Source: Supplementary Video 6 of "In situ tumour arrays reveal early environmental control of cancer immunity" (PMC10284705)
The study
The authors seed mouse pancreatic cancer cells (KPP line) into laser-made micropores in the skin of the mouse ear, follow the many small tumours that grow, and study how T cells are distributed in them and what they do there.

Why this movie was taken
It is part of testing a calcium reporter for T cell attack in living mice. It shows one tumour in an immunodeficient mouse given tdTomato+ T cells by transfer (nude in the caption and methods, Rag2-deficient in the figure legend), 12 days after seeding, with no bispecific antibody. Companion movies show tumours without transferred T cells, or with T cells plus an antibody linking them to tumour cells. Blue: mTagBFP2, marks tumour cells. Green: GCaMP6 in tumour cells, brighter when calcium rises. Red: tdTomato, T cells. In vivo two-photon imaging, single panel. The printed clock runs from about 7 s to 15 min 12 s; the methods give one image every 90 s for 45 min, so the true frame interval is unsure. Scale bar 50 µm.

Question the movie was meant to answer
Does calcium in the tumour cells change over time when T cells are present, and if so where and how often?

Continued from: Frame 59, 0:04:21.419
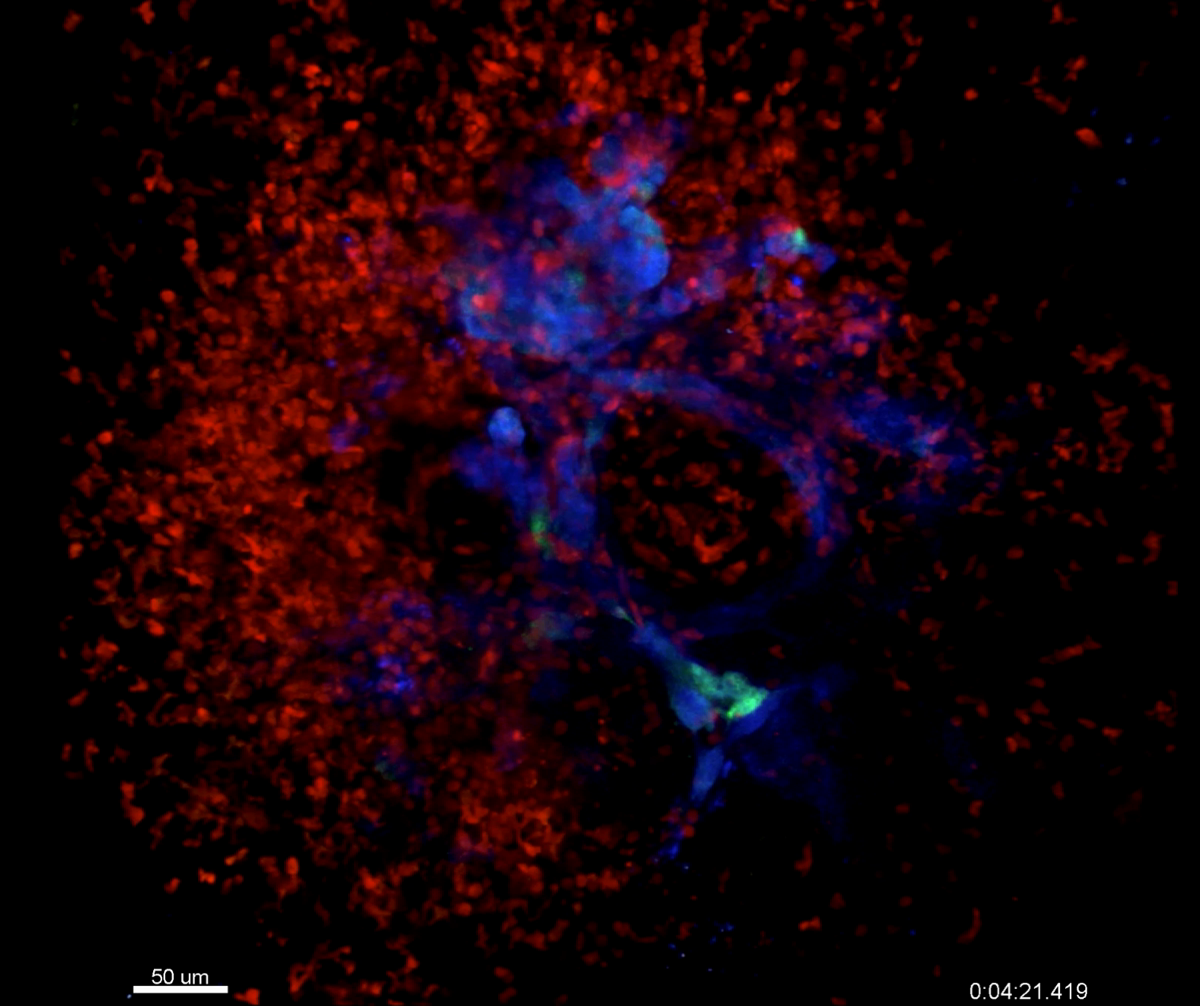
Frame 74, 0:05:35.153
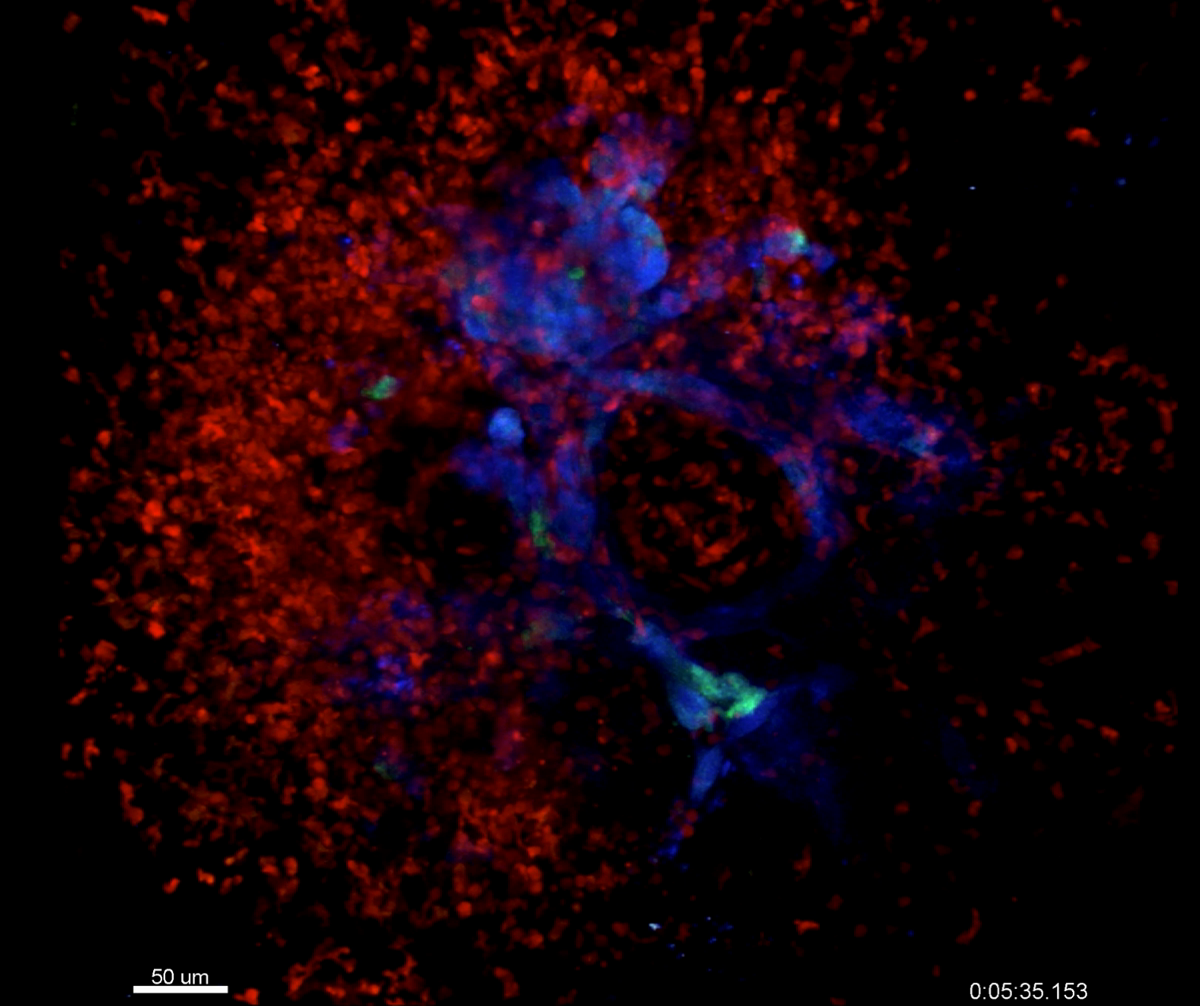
Calcium rises again in one of the two small tumour clumps that had just recovered on the dense T cell flank, the one nearer the main nest. Its GCaMP6 signal reappears at the dim mTagBFP2 that had stayed there, over roughly one cell's area, while the other clump stays dark. This is its third rise, which supports the earlier reading that cells at this site survived and restored low calcium, although a neighbour within the clump could be responding this time.

T cells still crowd the site, so another sublethal perforin hit is plausible; repeated store release would look the same. The rise arrives in one step after a long unchanged stretch and then stays unchanged to the end, with no second T cell rearrangement, so only one true image is known to contain it.

Inside the main nest, a diffuse GCaMP6 haze sharpens into a small bright spot in the same step while mTagBFP2 there is steady, most likely another local flux. The cluster below the ring remains bright, and no tumour cell visibly breaks up.

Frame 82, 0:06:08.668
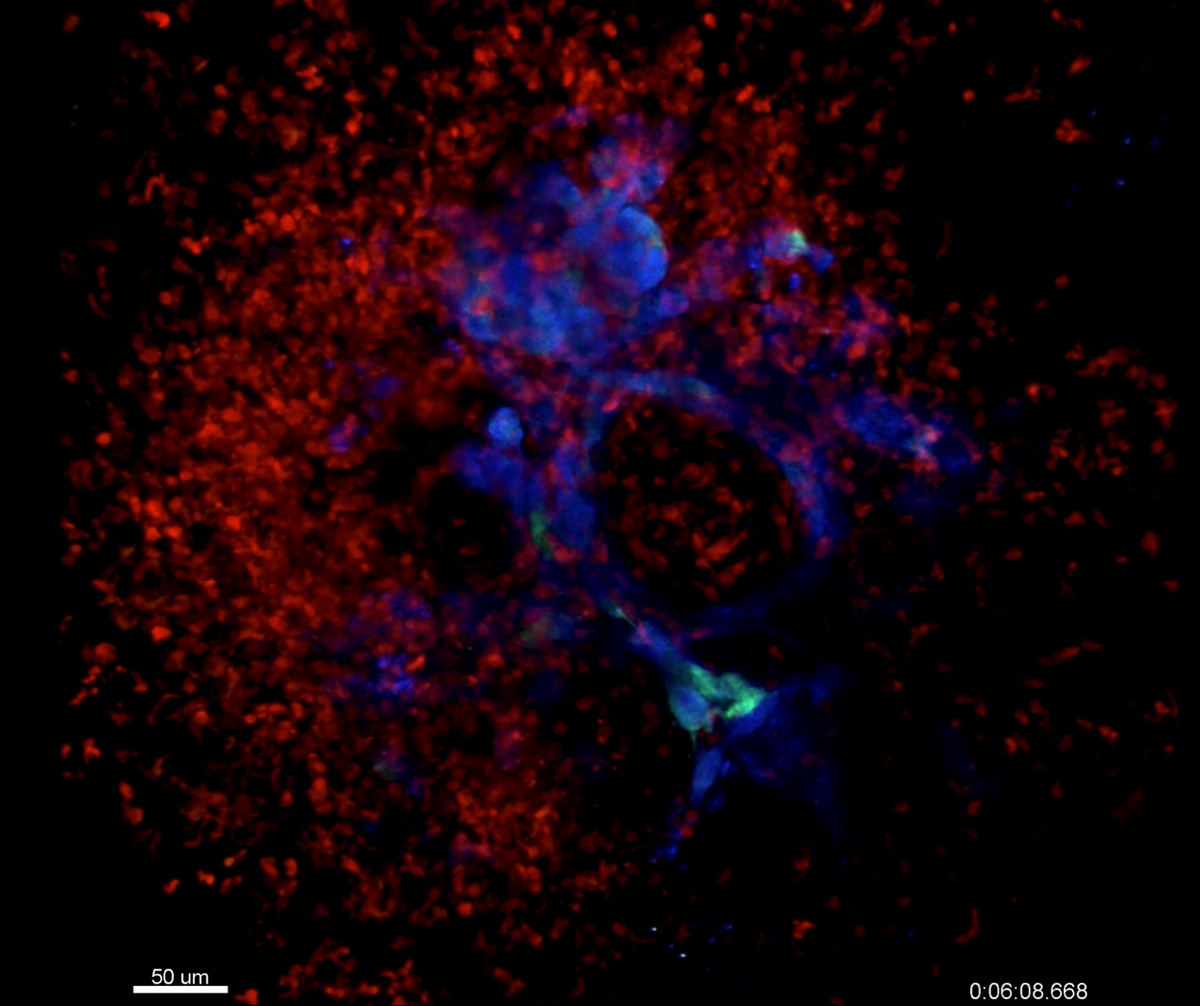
Tumour cells on the dense T cell flank bring calcium back down again. The clump nearer the main nest loses the GCaMP6 signal of its third rise, while dim mTagBFP2 stays at the same spot and its neighbour stays dark. The site has thus gone through three rises and three falls with its cytosolic marker retained, which points to repeated, reversible fluxes rather than terminal overload, though different cells in the clump may have taken turns. T cells still crowd the site, so sublethal perforin hits with membrane repair and spontaneous store release remain equally open.

The small spot inside the main nest dims almost completely in the same step, with mTagBFP2 largely kept, so it too was probably brief. T cells shift in that step as well, and then nothing changes for at least 20 s.

A cell adjoining the cluster below the ring does the opposite: GCaMP6 roughly doubles across it and along its outline while its mTagBFP2 does not rise, so its calcium probably went up. The cluster itself stays bright.

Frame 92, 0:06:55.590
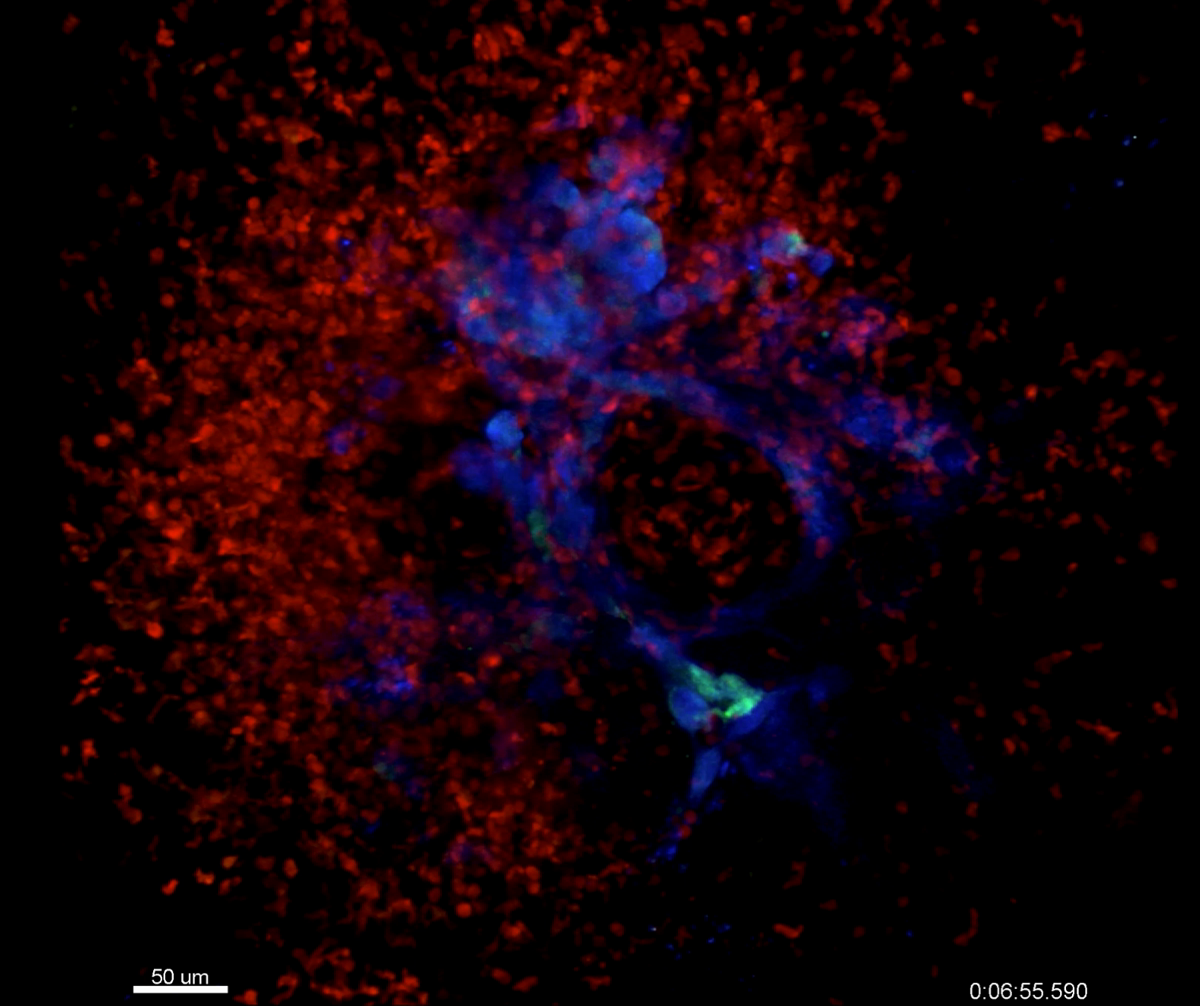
Tumour cells in the clump nearer the main nest go through a fourth calcium rise and fall. GCaMP6 lights up just after the last note, stays unchanged for about 30 s of clock time and is gone by the end, while dim mTagBFP2 remains with the same brightness and shape. A cell there still keeps its marker and clears calcium, so repeated reversible flux continues to fit better than lysis.

A small spot inside the main nest, about 120 µm away, brightens and fades in the same two steps, much as it fell with this clump before. The shared timing could mean a signal common to both sites, but with so few images two separate fluxes can easily look synchronous. A focus shift is unlikely to link them, because mTagBFP2 does not flicker with GCaMP6. T cells rearrange in both steps but still crowd the clump, so their role stays unresolved.

The cell adjoining the cluster below the ring loses its extra GCaMP6 in the first of the two steps, so that rise was brief, while the cluster remains bright.

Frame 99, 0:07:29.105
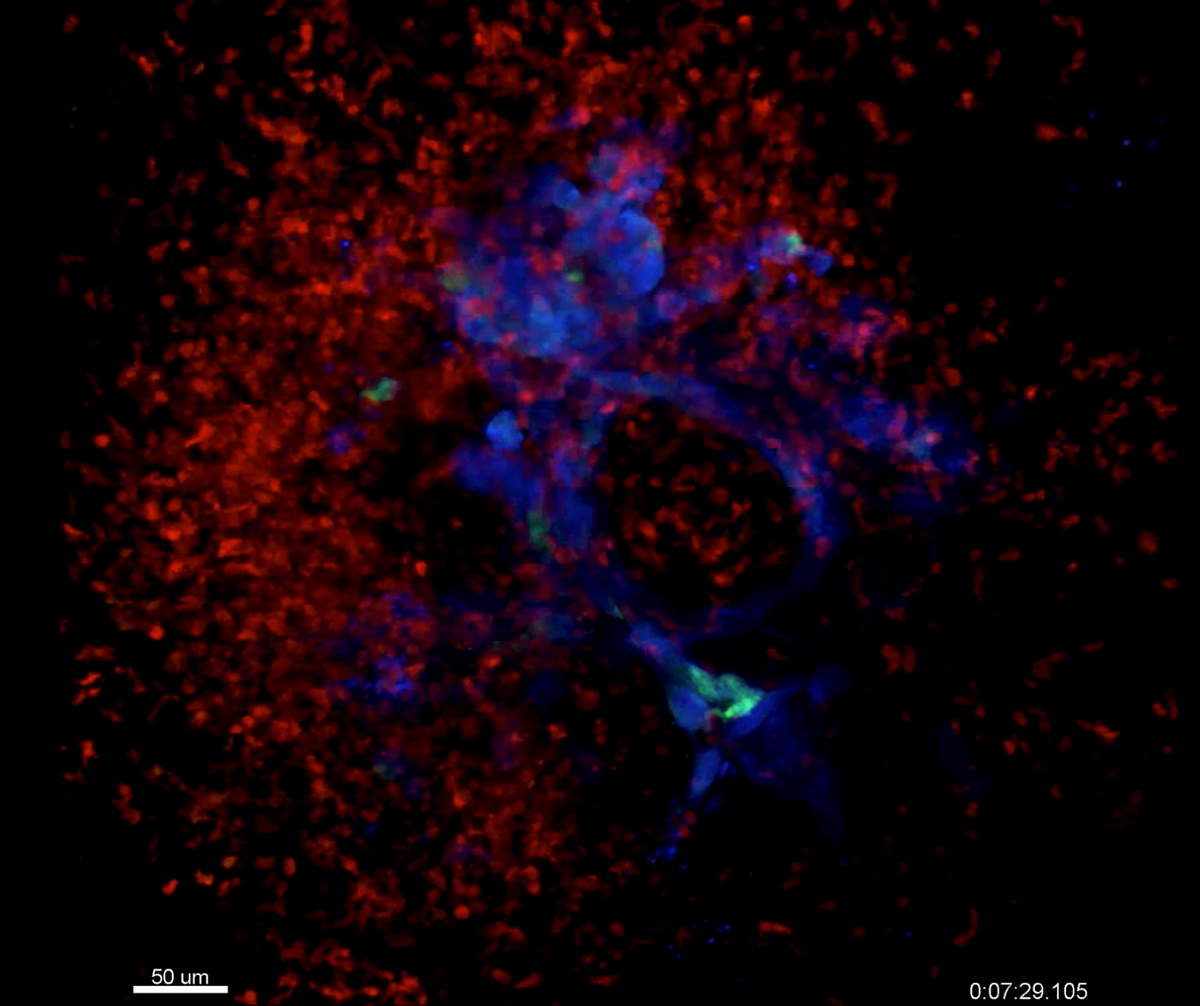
Tumour cells in the small clump nearer the main nest raise calcium a fifth time. GCaMP6 reappears over about one cell's area at the dim mTagBFP2 that had remained there, so a cell at this site has stayed intact enough to respond again. The neighbouring clump stays dark, so the response remains local on this flank.

Inside the main nest, the faint GCaMP6 haze sharpens into a small spot in the same step, and the nest-edge cell facing the flank brightens. mTagBFP2 is unchanged at the clump and the nest edge, so these look like real calcium rises rather than tissue moving into focus. The clump has now been bright in every second image since 5:35. That could be a rhythm of about two images, or a faster one sampled too rarely. Independent cells alternating like this would often fall into step by chance, so the pairing need not mean a shared signal.

T cells also rearrange in that step and still crowd the clump, so attack cannot be excluded. Recurrent store release fits equally well. The cluster below the ring remains bright but has lost about a third of its starting GCaMP6 signal.

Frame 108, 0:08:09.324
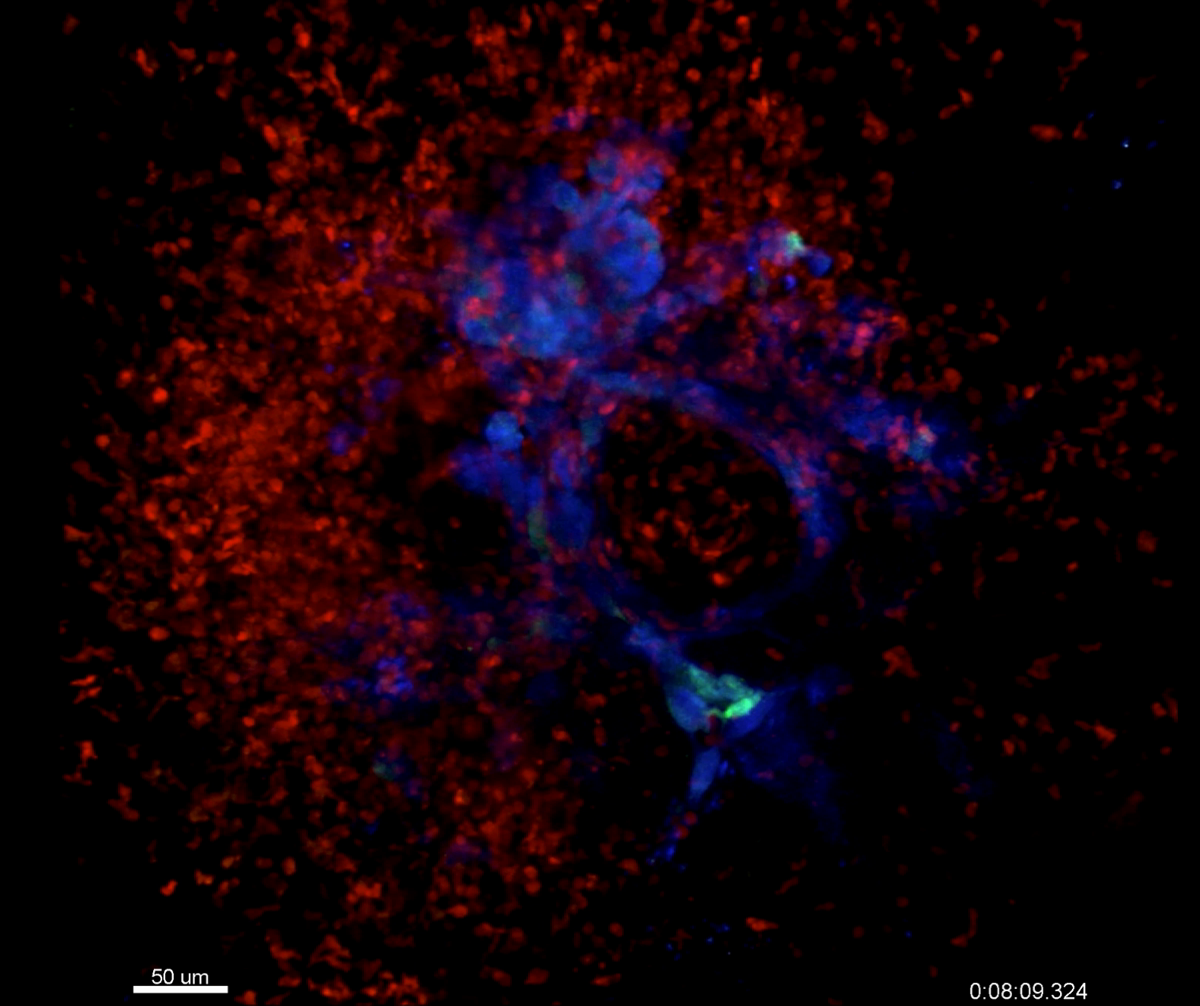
The tumour clump nearer the main nest, on the dense T cell flank, clears its calcium for a fifth time. GCaMP6 drops to background while mTagBFP2 keeps its shape and brightness there, so the cell has neither lysed nor left the focal plane. The nest spot dims to a faint haze and the nest-edge cell loses its GCaMP6 in the same late step, after at least 33 s without change.

mTagBFP2 dips a little at the nest edge, so a slight focus change may add to the loss there, but the clump shows no such dip. Sites over 100 µm apart have switched together repeatedly; that allows a shared signal, although cells that each alternate from image to image would also coincide under such sparse sampling.

T cells rearrange across the flank in that step and still crowd the clump, so perforin-driven flux remains possible but unsupported by timing. The cluster below the ring stays the brightest site while continuing to weaken, and its upper part dims visibly. The GCaMP6-positive cell beyond the nest on the other flank persists.

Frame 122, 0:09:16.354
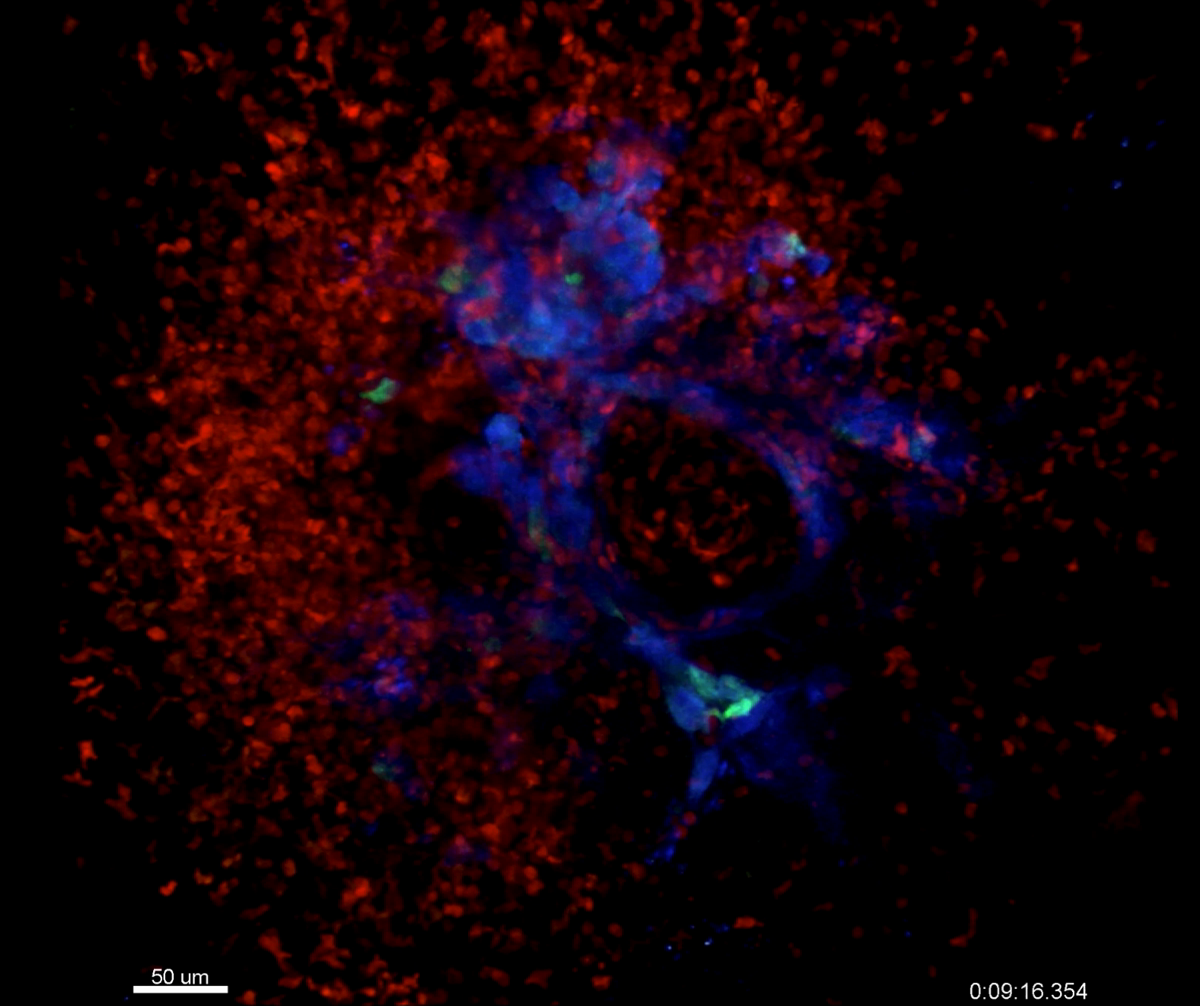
Three tumour sites raise calcium together: the clump nearer the main nest, the spot inside the nest and the nest-edge cell facing the flank all brighten in GCaMP6 in one step, after at least 20 s without change, then hold for over 30 s, one true image. Their mTagBFP2 changes by only a few percent and keeps its pattern across the step, so tissue moving between depths cannot explain GCaMP6 going from background to bright. The clump has now risen six times and still carries its marker, which shows a cell there repeatedly clearing calcium and surviving so far.

A common trigger, such as a diffusing signal, would explain the shared timing. So would independent cells with short, recurrent store release, because images are too sparse to separate their phases. Perforin hits would have to recur in the same few cells while neighbours among equally dense T cells stay quiet, which is possible but less simple.

T cells across the field rearrange in that step and still crowd the clump. Its neighbouring clump stays dark, and the cluster below the ring remains bright but further reduced, with no visible tumour cell breakup.

